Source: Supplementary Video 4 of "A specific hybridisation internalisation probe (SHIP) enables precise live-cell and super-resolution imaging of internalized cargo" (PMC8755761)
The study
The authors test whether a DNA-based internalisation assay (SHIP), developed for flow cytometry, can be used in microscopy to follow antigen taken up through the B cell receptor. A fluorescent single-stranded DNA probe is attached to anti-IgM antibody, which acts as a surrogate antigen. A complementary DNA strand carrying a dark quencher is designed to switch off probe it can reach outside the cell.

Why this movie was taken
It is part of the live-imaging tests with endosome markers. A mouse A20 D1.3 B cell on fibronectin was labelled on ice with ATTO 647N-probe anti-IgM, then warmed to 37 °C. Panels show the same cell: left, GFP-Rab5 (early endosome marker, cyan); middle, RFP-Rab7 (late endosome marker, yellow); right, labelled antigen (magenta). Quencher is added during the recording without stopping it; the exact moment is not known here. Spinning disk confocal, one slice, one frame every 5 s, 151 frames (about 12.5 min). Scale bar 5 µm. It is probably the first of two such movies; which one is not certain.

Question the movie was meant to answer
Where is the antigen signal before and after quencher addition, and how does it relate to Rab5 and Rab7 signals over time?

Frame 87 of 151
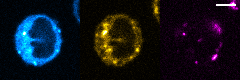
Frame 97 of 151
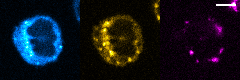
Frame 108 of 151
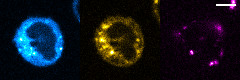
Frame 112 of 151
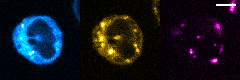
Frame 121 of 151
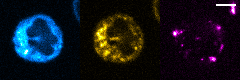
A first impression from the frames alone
Antigen at least 7 to 12 min old still meets Rab5 on Rab7 endosomes. Seen: most of the membrane goes dark at frame 2 and stays dark. Protected antigen coincides with or is flanked by compact Rab5, usually with Rab7, around frames 103-112, 112-116, 133-149 and 148-151. Inference: the quencher turns this into a pulse-chase. Antigen that was sealed inside before frame 2 has been there over 12 min by frame 150, plus any part of the warm incubation. One-way Rab5-to-Rab7 maturation should have emptied Rab5 from this cohort, but late Rab5 encounters continue. This suggests repeated docking or fusion of early endosomes with mature ones, or a long-lived hybrid compartment that retains antigen. Overexpressed Rabs, blur between neighbours, or cargo newly taken up from incompletely quenched clusters could mimic it.

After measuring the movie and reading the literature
Old antigen meets early-endosome marker less with time
In one B cell, a small share of antigen spots (63 of 683, against about 28 expected by chance) still overlap the early-endosome marker Rab5 7–12 minutes after the surface signal was quenched, but the overlap fades with time and antigen compartments of mixed early and late identity were already described by the same group.

B cells move antigen inwards through endosomes that are expected to trade Rab5 for Rab7. The reader saw antigen meeting Rab5 long after surface probe was quenched and proposed repeated visits by early endosomes, or a lasting hybrid compartment.

The tests that would decide this could not be run. In one optical slice no carrier can be followed from quenching to the late matches, neighbours cannot be separated in depth, and content mixing was not labelled. The one decisive test that could be run, the trend, went against undiminished meetings: the excess of antigen-Rab5 overlap over chance falls from 13.5 percentage points in frames 2-51 to 6.2, then 8.8, then 2.3 in frames 117-151, and the drop is outside sampling error. The last value vanishes under stricter detection.

What is seen is still real. This cell's surface signal is lost between frames 1 and 2; Fig 4A shows this cell and puts quenching at 17:50. In frames 87-151, 63 of 683 antigen spots lie within 0.4 µm of compact Rab5, against about 28 expected. These form 30 episodes, only 5 of them with at least four matched frames. Of the 63, 47 also have Rab7. The named margin, notch and cleft are found, although the margin is often flanking.

The decline has its own caveat. Antigen-Rab7 overlap is nearly level, but Rab5-Rab7 overlap also falls, so Rab5 spots may become less specific late. Leaving out a bright left cluster restores a small late excess. A second Rab5/Rab7 cell shows no decline over five minutes, while a GFP-Rab5 cell does. Neither reaches the ages claimed, so the late claim rests on one cell.

The pulse-chase is also imperfect. In-slice antigen more than doubles after quenching. Dequenching is not supported: the probe-to-AF488 ratio falls in both two-colour movies. Movement in depth or late uptake is left, untested.

The biology is familiar. The source plots EEA1 overlap persisting at 30 min, and the same group states that antigen gathers in atypical compartments of mixed early and late identity. Rab5 kiss-and-run on sorting endosomes is known in worms. All that is left as new is a one-cell decline after quenching.

Verdict: late Rab5 matches exist but are few and fading; mixed or clustered compartments explain them, and repeated feeding is unshown.

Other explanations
1. Repeated docking or fusion of early endosomes with old carriers: about 0.1. For: intermittent episodes (30, of which 5 last at least 4 frames) and notch spots that part and rejoin. Against: overlap declines; gaps often coincide with a spot crossing the threshold; no content mixing or tracked identity.
2. Rab5 fully lost by one-way maturation (the standard expectation): about 0.15 for the last 3 min. For: significant decline, near chance in 117-151. Against: 87-116 is clearly above chance; notch matched in 5 consecutive frames.
3. Antigen cohort not closed in this slice (movement in depth, late uptake, incompletely quenched clusters): about 0.5 as a contributor. For: in-slice antigen rises about 40,000 to 90,000; left cluster jumps to 33,800 after frame 120; rise also in the GFP-Rab5 movie. Depth movement is an inference, not measured.
4. Quencher failing inside the cell (dequenching): about 0.05. Against: probe/AF488 ratio falls, 0.133 to 0.074 over about 7 min in movie 1 and 0.178 to 0.056 in movie 2 (masks rough); no sign of recovery. Those cells may differ from this one.
5. Overexpressed Rabs promoting mixed identity: about 0.3 as a contributor, untested; Fig S3 legend describes endogenous EEA1/Rab7 vesicles with antigen.
6. Chance or blur alone: about 0.35 for 117-151, under 0.05 for 87-116.

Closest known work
Nearest: PMC10649364 (opened), same group and cell line. It states, from its ref 24, that antigen gathers in a perinuclear cluster with both early and late markers, suggesting atypical compartments of mixed identity, and that peripheral ones are similarly heterogeneous immediately after activation. Same: mixed identity of antigen endosomes. What is left as new: only a one-cell, single-slice decline in Rab5 overlap after quenching. Ref 24 itself was not found or read.
PMC8755761 (source, opened): Figs 2C and 4.
PMC9359993 (opened): kiss-and-run of Rab5 vesicles on sorting endosomes in worm intestine; same type of encounter, other cell and acceptor.
PMC9468668 (opened): warns that vesicles under 200 nm are unresolved in the crowded B cell cytoplasm.
PMC8980073 (abstract only): Rab5 and Rab7 macropinosomes fuse in Dictyostelium.

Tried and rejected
Tests the claim needs that could not be run: following one carrier from frame 2 to the late matches (single slice, 5 s frames), 3D separation of neighbours, content mixing, endogenous Rabs.
Trend test: came out against sustained Rab5 meetings.
Dequenching: tested against AF488 with moving masks; ratio falls, not rises; the earlier fixed mask was unsuitable because movie 1's cell moves.
Antigen-Rab7 sites versus other Rab7 sites: more Rab5 in 87-116 (0.31 vs 0.11) but unresolved in 117-151 (0.19 vs 0.12, CI -0.012 to 0.144).
Band-pass intensity: uninformative for Rab5. Splice or bleaching: no repeated frames, steady GFP/RFP.

